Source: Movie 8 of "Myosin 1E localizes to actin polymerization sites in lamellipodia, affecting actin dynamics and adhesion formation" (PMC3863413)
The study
The authors express fluorescently tagged Myosin 1 isoforms, long-tailed (1E) or short-tailed (1B, 1C, 1G), in mouse embryonic RPTPα+/+ fibroblasts spreading on fibronectin-coated glass, and ask where the isoforms go and how they move in lamellipodia.

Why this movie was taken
It is part of the single-particle tracking, in which Myosin 1G is compared with Myosin 1E and a membrane-bound control protein. It shows PAmCherry-tagged Myosin 1G (label "Myo1G") in one greyscale panel; bright spots are fluorescent Myosin 1G particles near the glass. Imaging is by TIRF (100× lens) with the 561 nm laser at maximum power and maximum gain, so the background is noisy. The view is a crop of a lamellipodial region; the methods say crops were rotated so the cell edge lies parallel to the top of the box, but the edge is not marked. Captured at 30 frames per second and played in real time; about 70 frames, no printed clock. Scale bar 5 µm.

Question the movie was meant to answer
How do individual Myosin 1G particles move in the lamellipodium, and is their motion random or directed?

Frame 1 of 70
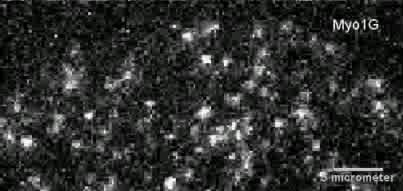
Myosin 1G sits at the interface between the plasma membrane and the actin network of a spreading fibroblast's lamellipodium. From work on class 1 myosins, it is a single-headed motor: its head binds actin and hydrolyses ATP, its calmodulin-binding neck acts as a lever, and its short basic tail binds acidic phosphoinositides in the membrane. It can therefore link the membrane to branched actin, which in lamellipodia polymerises at the edge and flows rearward.

The experiment asks which partner governs its movement. Membrane-held molecules should wander randomly, while actin-bound ones should pause, ride rearward flow or be driven toward barbed ends at the edge. At typical flow speeds of tens of nanometres per second, a movie of about 2.3 s would show only a slight drift, whereas diffusion or motor-driven runs could carry a particle much further.

At this moment, Myosin 1G is spread across the ventral surface as many separate particles, with no continuous band at an edge. They thin out toward the top, where the unmarked cell margin probably lies. Some are compact and bright, others faint and smeared; the latter may be molecules moving during the exposure or close neighbours, although noise blurs the distinction. One frame cannot show direction.

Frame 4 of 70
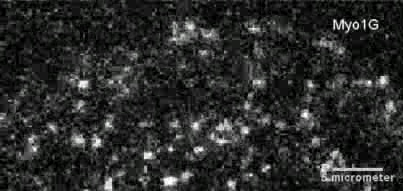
Over about 0.1 s, Myosin 1G behaves as a mixed population: some particles hold their place while many neighbours shift, smear or vanish between frames. One bright particle deep in the lamellipodium stays within a fraction of a micrometre throughout, and others jitter near their starting positions. In the central group, particles rearrange at each step without moving together toward or away from the presumed edge.

This restlessness fits Myosin 1G held loosely to a fluid membrane. A typical membrane protein diffusing at about 0.5 µm²/s would cover roughly half a micrometre in this time, whereas rearward flow would carry actin only a few nanometres. The steadier particles may be bound to actin or confined, but slow flow would look equally still here. Lost spots could reflect fast movement, detachment out of the TIRF field, or PAmCherry blinking or bleaching. With crowding and noise, identities remain uncertain, and three steps cannot rule out short directed runs.

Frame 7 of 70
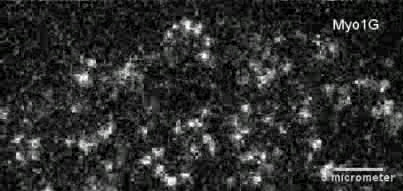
Myosin 1G continues to show two behaviours, which fits a motor that switches between a mobile membrane-held state and a more restrained one, although binding itself is not visible. Over another 0.1 s, the bright particle deep in the lamellipodium barely moves, and another toward the presumed edge keeps its place while its brightness fluctuates. These could be held by actin or by a confined membrane patch.

Elsewhere, Myosin 1G reorganises almost every frame. One compact patch in the middle of the region brightens within a single frame, then over the next two breaks into several fainter particles across roughly 2–3 µm. That is faster than one membrane molecule at 0.5 µm²/s should spread, so it probably includes several molecules, with some entering or leaving the TIRF field or blinking. The group closest to the presumed edge changes shape but remains there, either locally retained or continually replaced.

Neighbours share no common direction, so neither collective rearward flow nor edgeward transport is evident.

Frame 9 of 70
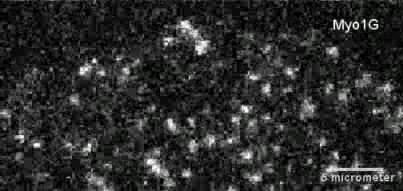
Myosin 1G keeps exchanging between restless and briefly steady behaviour, and over these two frames (about 70 ms) neighbours still move independently. Midway back from the presumed edge, one compact particle stays within a few tenths of a micrometre. Nearby, two others move apart in the last step, from roughly 1.3 to 2 µm, mostly because one shifts sideways while the other barely moves. Shared actin flow would carry them together, so separate diffusion is the simpler reading, though their identities are uncertain.

A hazy patch closer to the edge becomes several compact particles. Those molecules may have slowed or bound, but blinking or changing overlap could look similar. Meanwhile, one bright particle deep in the lamellipodium fades abruptly, through movement, detachment or photophysics.

The group nearest the edge changes from an arc to a short diagonal row as its members close up. That supports local retention or replacement, not a clear run along actin.

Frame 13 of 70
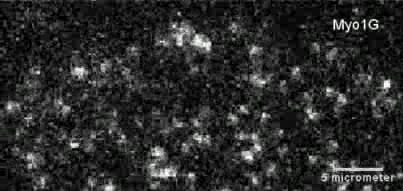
Some Myosin 1G particles now hold still long enough to suggest transient capture, while others keep roaming, and the contrast is sharpest over this 0.13 s. One particle on the flank of the region turns compact and bright, then stays within about 0.1 µm for four consecutive frames. Another, deep and right of centre, stays within about 0.2 µm in all five. Freely diffusing membrane proteins would probably have wandered several times further, so these may be held by actin or trapped in small membrane domains.

A second bright particle, deeper in the lamellipodium on the opposite flank, creeps roughly 0.5 µm toward the presumed edge over 0.1 s. That is about 5 µm/s, well above the tens to hundreds of nanometres per second typical of class 1 motors, so slow or confined diffusion fits better than a powered run. A dimmer neighbour appears to shift sideways by over a micrometre.

The near-edge group rearranges in place, and the deep cluster opens into an upper particle and a lower row, again without shared drift.

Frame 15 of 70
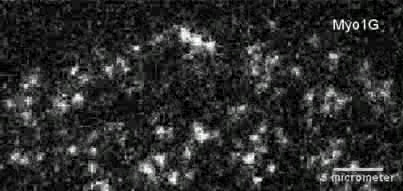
Myosin 1G's steady particles flicker, so an apparent release can mislead. The flank particle that had held still for four frames smears and dims over these 70 ms, but a faint signal stays at the same place, so blinking or a brief excursion fits as well as release. The deep particle that had crept toward the presumed edge dims, and a spot that is plausibly the same one reappears about 0.5 µm farther back. A reversal like that favours diffusion over a motor-driven run.

Other molecules stay restrained: the bright deep particle toward the other flank remains within about 0.3 µm. In the deep cluster, the lower row breaks into two spots nearly 3 µm apart, probably through independent wandering and exchange, since their identities are uncertain.

Near the edge, the group tightens into a diagonal row about 3–4 µm long without advancing. Its persistence while neighbours turn over suggests local retention, perhaps on actin or a membrane fold, but its members cannot be resolved.

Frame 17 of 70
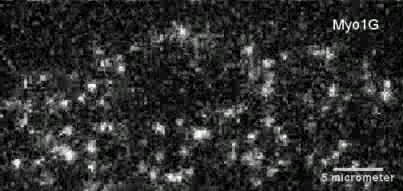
Myosin 1G's hold near the presumed edge proves transient: within about 70 ms the bright diagonal row blurs into haze, leaving one compact spot at its former outer end. The remaining molecules may have been released to diffuse, left the TIRF field or gone dark together. This weakens my earlier suggestion of lasting local retention there.

Elsewhere, the flank particle that had dimmed is compact again at the same place, so it blinked or was quickly replaced there rather than lost. The bright particle in the middle of the region stays within roughly 0.3 µm while its outline changes, as expected if it is tethered to actin or confined. On the left flank, a particle keeps to within about 0.4 µm, while beside it a new one appears and a similar spot then lies over 1 µm away. A single step that long in 33 ms would imply about 10 µm²/s, faster than most membrane proteins, so these are probably different molecules.

Deeper there, a small spot enlarges and brightens within one frame, probably because more molecules enter the field or overlap. No shared direction emerges.

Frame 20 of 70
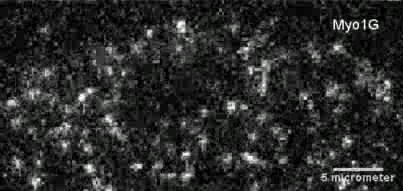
Myosin 1G again shows both restraint and rapid turnover within 0.1 s, sometimes in neighbouring particles. On the left flank, the deeper particle of a pair stays within about 0.2 µm in all four frames, while its companion moves toward it until the gap narrows from roughly 1.6 to 1.1 µm. Rearward flow would hardly alter that spacing in this time, so one molecule is probably tethered to actin or confined while the other diffuses nearby.

Deeper on that flank, the enlarged patch breaks up by the next frame, supporting a brief overlap of several molecules. The bright particle in the middle of the region also loses its compact signal in one step, through release, bleaching or blinking.

Near the presumed edge, the compact spot persists, holding within about 0.3 µm over the last three frames, while a tail behind it appears and vanishes. My last note therefore overstated the loss of retention there: a core remains, or is replaced, as neighbours exchange. No common direction emerges.

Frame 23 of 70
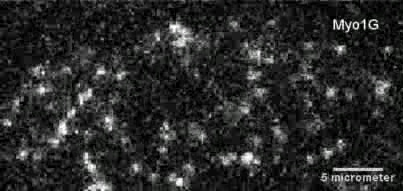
Myosin 1G continues to combine restraint with local exchange over this 0.1 s, and the flank pair now shows it more clearly. The deeper partner stays within about 0.2 µm, extending its pause to roughly 0.2 s, while its companion wanders: their spacing goes from about 1.1 to 1.5 µm, then down to 0.9. That fits one molecule held by actin or a small membrane domain beside a more mobile one.

Deeper on that flank, a Myosin 1G patch brightens within one frame and largely stays put for the next two. In the last frame it falls into line with the pair and other particles, forming a diagonal row about 6 µm long. An underlying actin bundle could align them, but chance is as likely, since no particle is seen running along it.

Near the presumed edge, the compact core broadens to about 2 µm without advancing, probably as more molecules enter, light up or spread. This supports local retention with exchange.

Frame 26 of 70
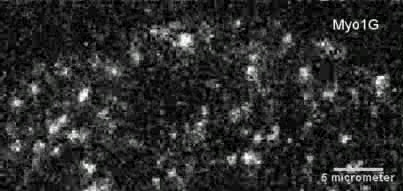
Myosin 1G's diagonal row proves to be a brief alignment rather than a lasting array, which weakens my suggestion of an underlying actin bundle. Within one frame its middle and deeper members disperse or go dark. An elongated patch returns within about 1 µm of one deep member's former place two frames later, but its identity is uncertain and no particle is seen travelling along the line.

The row's upper end is the flank pair, and it behaves differently. Its members stay about 0.9 µm apart for three frames, then appear as one elongated spot between their former places. Most of their combined light remains, so two molecules have probably come together, by chance or at one actin or membrane site. A second particle nearby holds for two frames, then dims and leaves only a faint patch nearly 1 µm away, consistent with release, though blinking could mimic it.

Near the presumed edge, the broad patch condenses into a compact spot that stays within about 0.4 µm for three frames, so local retention there recurs. These pauses show no common drift.

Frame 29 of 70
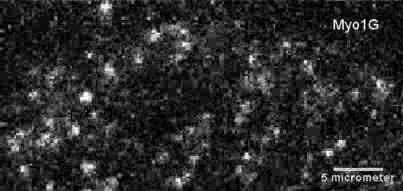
Myosin 1G still switches between restraint and mobility, and the left flank shows both side by side over this 0.1 s. The spot in which the flank pair came together stays within about 0.5 µm and gives out about as much light as the two did apart, so it probably still holds both. Signal has stayed at that place for roughly 0.4 s, which suggests actin binding or a small membrane trap, and its change from elongated to compact could be the two molecules jostling. Just deeper, the elongated patch splits in one frame and then loosens into several dim spots, so it was more likely several molecules than one. A neighbour shifts about 0.7 µm in a single step and then stays nearly still, as a diffusing molecule would on capture, though substitution is possible.

Near the edge, the compact core gives way to an arc of separate spots, so retention there has loosened again. A bright particle also appears in the last frame well beyond the dome that Myosin 1G has outlined so far, roughly 3–4 µm outside it. It is therefore probably a fluorophore on bare glass rather than Myosin 1G in the lamellipodium. No common drift emerges.

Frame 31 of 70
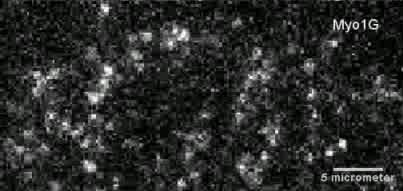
Myosin 1G shows clear restraint in some places while exchange continues around it. Deep on the right flank, two neighbouring particles each stay within about 0.2 µm for all three frames, keeping their spacing near 1.6 µm. Two freely diffusing molecules would rarely both stay so still, so each is probably held by actin or a small membrane trap, though slow rearward flow would be invisible over 70 ms.

On the left flank, the long-paused spot dims in place, then a bright spot lies nearly 1 µm to its side. Release followed by a diffusive step could explain this, but so could replacement. Deeper there, a cluster scatters while a short diagonal row holds for two frames; whether actin aligns it is unclear.

Near the edge, the arc closes into a compact cluster, so molecules gather there again without advancing. The particle outside the cell stays within about 0.1 µm in all three frames. If it is stuck to glass, as its place suggests, it is a useful comparison: a spot can hold this still with no lamellipodial actin or membrane around it, so stillness alone does not prove binding inside the cell.

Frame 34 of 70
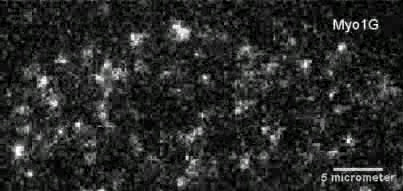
Myosin 1G continues to pause, gather and scatter locally over this 0.1 s, with no sign of a shared current. On the right flank, one particle stays within about 0.4 µm throughout, probably restrained by actin or a membrane domain. The near-edge cluster opens into separate spots, then condenses in place, again retaining Myosin 1G without advancing.

On the left flank, the diagonal row disperses, so any alignment was brief. Deeper there, two particles each stay within roughly 0.5 µm over the last three frames, while a neighbour appears to shift about 1.6 µm toward the edge in two steps. If it is one particle, that is over 20 µm/s, far beyond a class 1 motor, so diffusion or substitution is likelier.

The particle outside the cell outline stays within about 0.2 µm for three frames, then loses most of its light in one step. An isolated fluorophore on glass would bleach or blink in just this way. Similar sudden losses inside the cell therefore need not mean that Myosin 1G let go of actin or membrane.

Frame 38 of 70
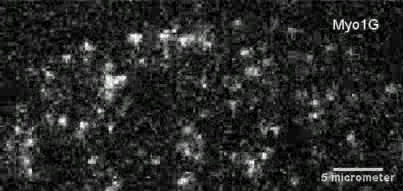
Myosin 1G is held at several widely separated sites, which fits independent local binding or trapping better than one shared retention zone. Over about 0.13 s, one particle beside the near-edge cluster stays within about 0.2 µm, one deep on the right flank within about 0.3 µm, and one at the rear of the region within about 0.4 µm. Free diffusion at 0.5 µm²/s would typically carry a molecule about 0.5 µm in this time, so the near-edge particle makes the strongest case for restraint.

The cluster next to it does the opposite, loosening into a row roughly 5 µm long, parallel to the presumed edge, without advancing. Molecules are probably spreading and exchanging there. On the left flank, a brighter scattered group condenses, while the bright deep particle gives way to a column of dimmer spots. Nearby, one spot dims, then reappears almost 1 µm edgeward, which could be diffusion, blinking or substitution. No common drift emerges.

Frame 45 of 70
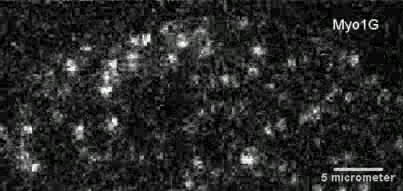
Myosin 1G shows both lasting restraint and slow wandering over this longer interval, about 0.23 s. In the sparse zone behind the near-edge row, a compact particle lights up where none lay before, reaching full brightness in about two frames. It then stays within about 0.3 µm for 0.2 s, as if one molecule had been captured there, although PAmCherry switching on could look the same.

Deep and right of centre, a bright particle or tight group stays within about 0.4 µm for the last 0.2 s. A spot has lain within about half a micrometre of this place in most frames since 0.2 s, so it is either a lasting tether or a site that keeps recapturing molecules.

On the left flank, the bright cluster keeps its place while its members merge, separate and loosen into a short column. Just deeper, one particle wobbles about 0.5 µm rearward and partly back while a neighbour shifts a similar distance edgeward, so independent diffusion fits better than flow.

Near the edge, the particle beside the row dims, wanders about half a micrometre, then brightens and splits into two spots, while the row breaks into haze and separate spots. On the right flank, a brief diagonal alignment becomes a faint streak, but no particle is seen running along it.

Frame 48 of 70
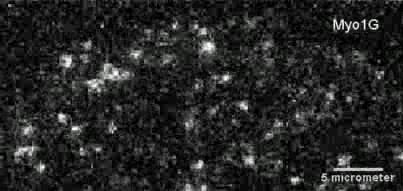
Myosin 1G is held at several separate sites while molecules beside them rearrange, so restraint again looks local rather than lamellipodium-wide. Deep in the lamellipodium, the bright particle right of centre stays within about 0.3 µm for another 0.1 s as it dims, extending its pause to roughly 0.3 s. At the far left, another holds within about 0.2 µm in all four frames. Both could be bound to actin or confined in the membrane; rearward flow would move them too little to tell.

The left-flank cluster spreads without leaving its site. Its column merges, then broadens into a patch about 4 µm long, roughly parallel to the presumed edge, as expected if several molecules diffuse and exchange there rather than travel on one track. A neighbour shifts about 0.7 µm edgeward in one step, then stops, suggesting diffusion followed by capture, or substitution.

Near the presumed edge, a two-lobed signal condenses into one bright spot that stays put for two frames, perhaps through brief clustering or overlap. No common drift emerges.

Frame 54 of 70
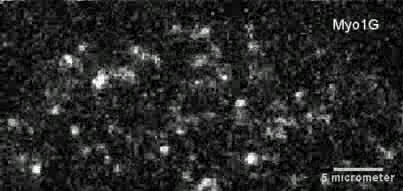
Several Myosin 1G particles now stay restrained much longer than neighbours less than 2 µm away, as expected if binding or trapping acts on them individually. Over about 0.2 s, the bright deep particle right of centre stays within about 0.4 µm, stretching its pause to roughly 0.5 s. It brightens again, so its earlier dimming was not lasting loss. Free diffusion at 0.5 µm²/s would typically carry it about 1 µm in that time.

On the left flank, one particle also keeps within about 0.4 µm, while a neighbour shifts sideways, then about 0.8 µm edgeward in 0.1 s. At 8 µm/s, that is too fast for a class 1 motor, so diffusion is likelier. The nearby cluster briefly links with edgeward spots, then brightens into one compact site, probably through local exchange.

Near the presumed edge, the bright spot holds for about 0.13 s before giving way to haze. That favours temporary retention over the chance overlap I suggested. No common drift emerges.

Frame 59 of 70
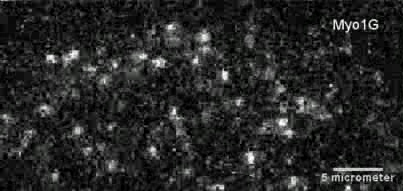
Restraint of Myosin 1G looks stronger at certain sites while other gatherings dissolve, so capture and release probably happen molecule by molecule. Over about 0.17 s, the bright deep particle right of centre stays within about 0.3 µm, extending its pause to nearly 0.7 s. A neighbour joins its flank for four frames, then disappears while the original spot remains. Two particles in the middle of the region, about 3 µm apart, also end within about 0.2 µm of where they began. One blurs briefly, then returns to the same place, suggesting a fixed actin or membrane site. Slow rearward flow remains undetectable here.

On the left flank, the compact site dims, then its remaining spot shifts about 0.6 µm edgeward. Closer to the edge, another spot gives way to a diagonal streak between 3 and 4 µm long, which resolves into separate spots next frame. One molecule covering that length in 33 ms would far outpace a class 1 motor, so several molecules, exchanging or diffusing, are likelier. No common drift emerges.

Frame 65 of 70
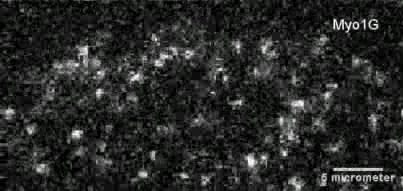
Some Myosin 1G particles keep their hold for most of the movie so far while others nearby roam, which favours capture of individual molecules over transport of a whole population. The bright deep particle right of centre stays within about 0.3 µm for another 0.2 s, stretching its pause to nearly 0.9 s. In the middle of the region, the deeper of the two steady particles also holds. Its partner, in place for some 0.9 s, fades to about half its light and blurs for about three frames without ever leaving its spot. Movement within a small trap or partial blinking could do this, so a full cycle of release and rebinding is not needed.

On the left flank, a restrained particle jitters within about 0.4 µm, but a neighbour appears to step rearward by some 1.3 µm in the last 0.1 s. That is about 13 µm/s, far faster than actin flow, so rapid diffusion or substitution is likelier.

Nearer the edge, the left-flank group draws together, then spreads into haze without leaving its site, probably as molecules exchange. No common drift emerges.

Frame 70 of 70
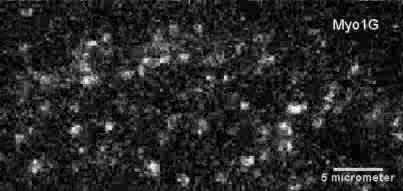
Myosin 1G ends the movie as it began, as molecules that are individually restrained or mobile rather than a population carried one way. Over these 0.17 s, the bright deep particle right of centre dims once and stays within about 0.6 µm, stretching its pause to roughly 1 s. The particle in the sparse middle zone has also now held for about 1 s. Free diffusion at 0.5 µm²/s would typically carry either about 1.4 µm, so actin binding, a membrane trap or sticking to the glass is likely. A left-flank particle dims for two frames, then brightens in place, suggesting photophysics or rebinding at a fixed site. In the middle of the region, a dimmer one shifts about 0.8 µm in one step, then nearly stops, as expected from diffusion followed by capture, or from substitution.

Nearer the edge, the left-flank group fades, returns as two spots and briefly forms a nearly 4 µm streak toward the edge before breaking up. Several molecules probably overlap there, since no particle runs its length.

Across the movie, diffusion with individual pauses explains Myosin 1G better than directed transport. The two longest-held particles drift rearward by less than about 0.15 µm/s, which still leaves room for slow actin-coupled flow.

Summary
Myosin 1G can bridge the plasma membrane and the actin network: its tail binds membrane lipids and its motor head binds actin. Its motion should therefore depend on which partner dominates. Over 2.3 s, Myosin 1G behaved as a mixed, mostly restless population. Many particles shifted, blurred or vanished between frames, as expected for molecules on a fluid membrane and for blinking. Others paused. A left-flank pair drew together near 0.85 s and stayed as one spot for about five frames. A particle lit up at about 1.3 s in an otherwise sparse zone and scattered by only about 0.2 µm around its place to the end. A deep site right of centre held a spot in most frames from 0.2 s onward. Summing the frames reveals the cell margin as a dome, and molecules repeatedly gathered and scattered within about 1–3 µm of it, without steady advance. One bright spot, seen for about 0.2 s, lay nearly 4 µm outside that dome and was probably a fluorophore on glass. No common drift appeared.

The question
The movie answers the question partly. Individual Myosin 1G particles look random, with intermittent confinement. The signal spreads at roughly 0.6–1 µm²/s, faster than the 0.16 µm²/s reported for the related Myo1c on artificial membranes (PMC4860596), though crowding makes this approximate. Successive steps show almost no directional memory, and mean movement toward or away from the edge is about 0.1 µm/s, indistinguishable from zero; a shared drift of 1 µm/s would have shown. Apparent steps of 5–20 µm/s were too fast for typical class 1 motors or actin flow, and temporary rows showed no particle running along them. Sustained fast transport is therefore not supported. Lamellipodial actin flow of 0.5–7 µm/min (PMC2535565), about 0.01–0.12 µm/s, is too slow to detect or exclude here, even with the longest pauses. Stillness alone is also weak evidence of binding, since the off-cell spot was equally still. Settling the question needs longer tracks, labelled actin and the membrane control.

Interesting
First, the deep site right of centre held a spot within about half a micrometre of one place in most frames from 0.2 s, with gaps near 0.9–1.1 s and a brighter phase from 1.3 s. It may be a fixed site that repeatedly captures Myosin 1G; one lasting molecule or a glass-stuck fluorophore is also possible. Confidence is moderate that the site recurs, low on the cause. Longer tracking with labelled actin, plus actin-binding and lipid-binding mutants, would test it.

Second, the near-edge gathering re-formed several times in roughly one area during the first 1.5 s, just inside the margin, then loosened and lay about 1 µm deeper on average. This could mark a membrane fold, lipid-rich patch or dense actin. Confidence is moderate that molecules recur there, low on the cause. In the paper's Myosin 1E movie, summed frames show a thin line along much of the margin, whereas Myosin 1G shows mainly this patch. Two-colour imaging with actin and membrane or phosphoinositide probes could distinguish the causes.

Third, Myosin 1G stays sparse behind that gathering throughout, with only about a quarter of the spots expected for the area. The membrane there may lie farther from the glass, or actin or an adhesion may exclude the protein. Confidence is high that it is sparse, low on why. Interference reflection imaging, a membrane marker and an adhesion marker would help.

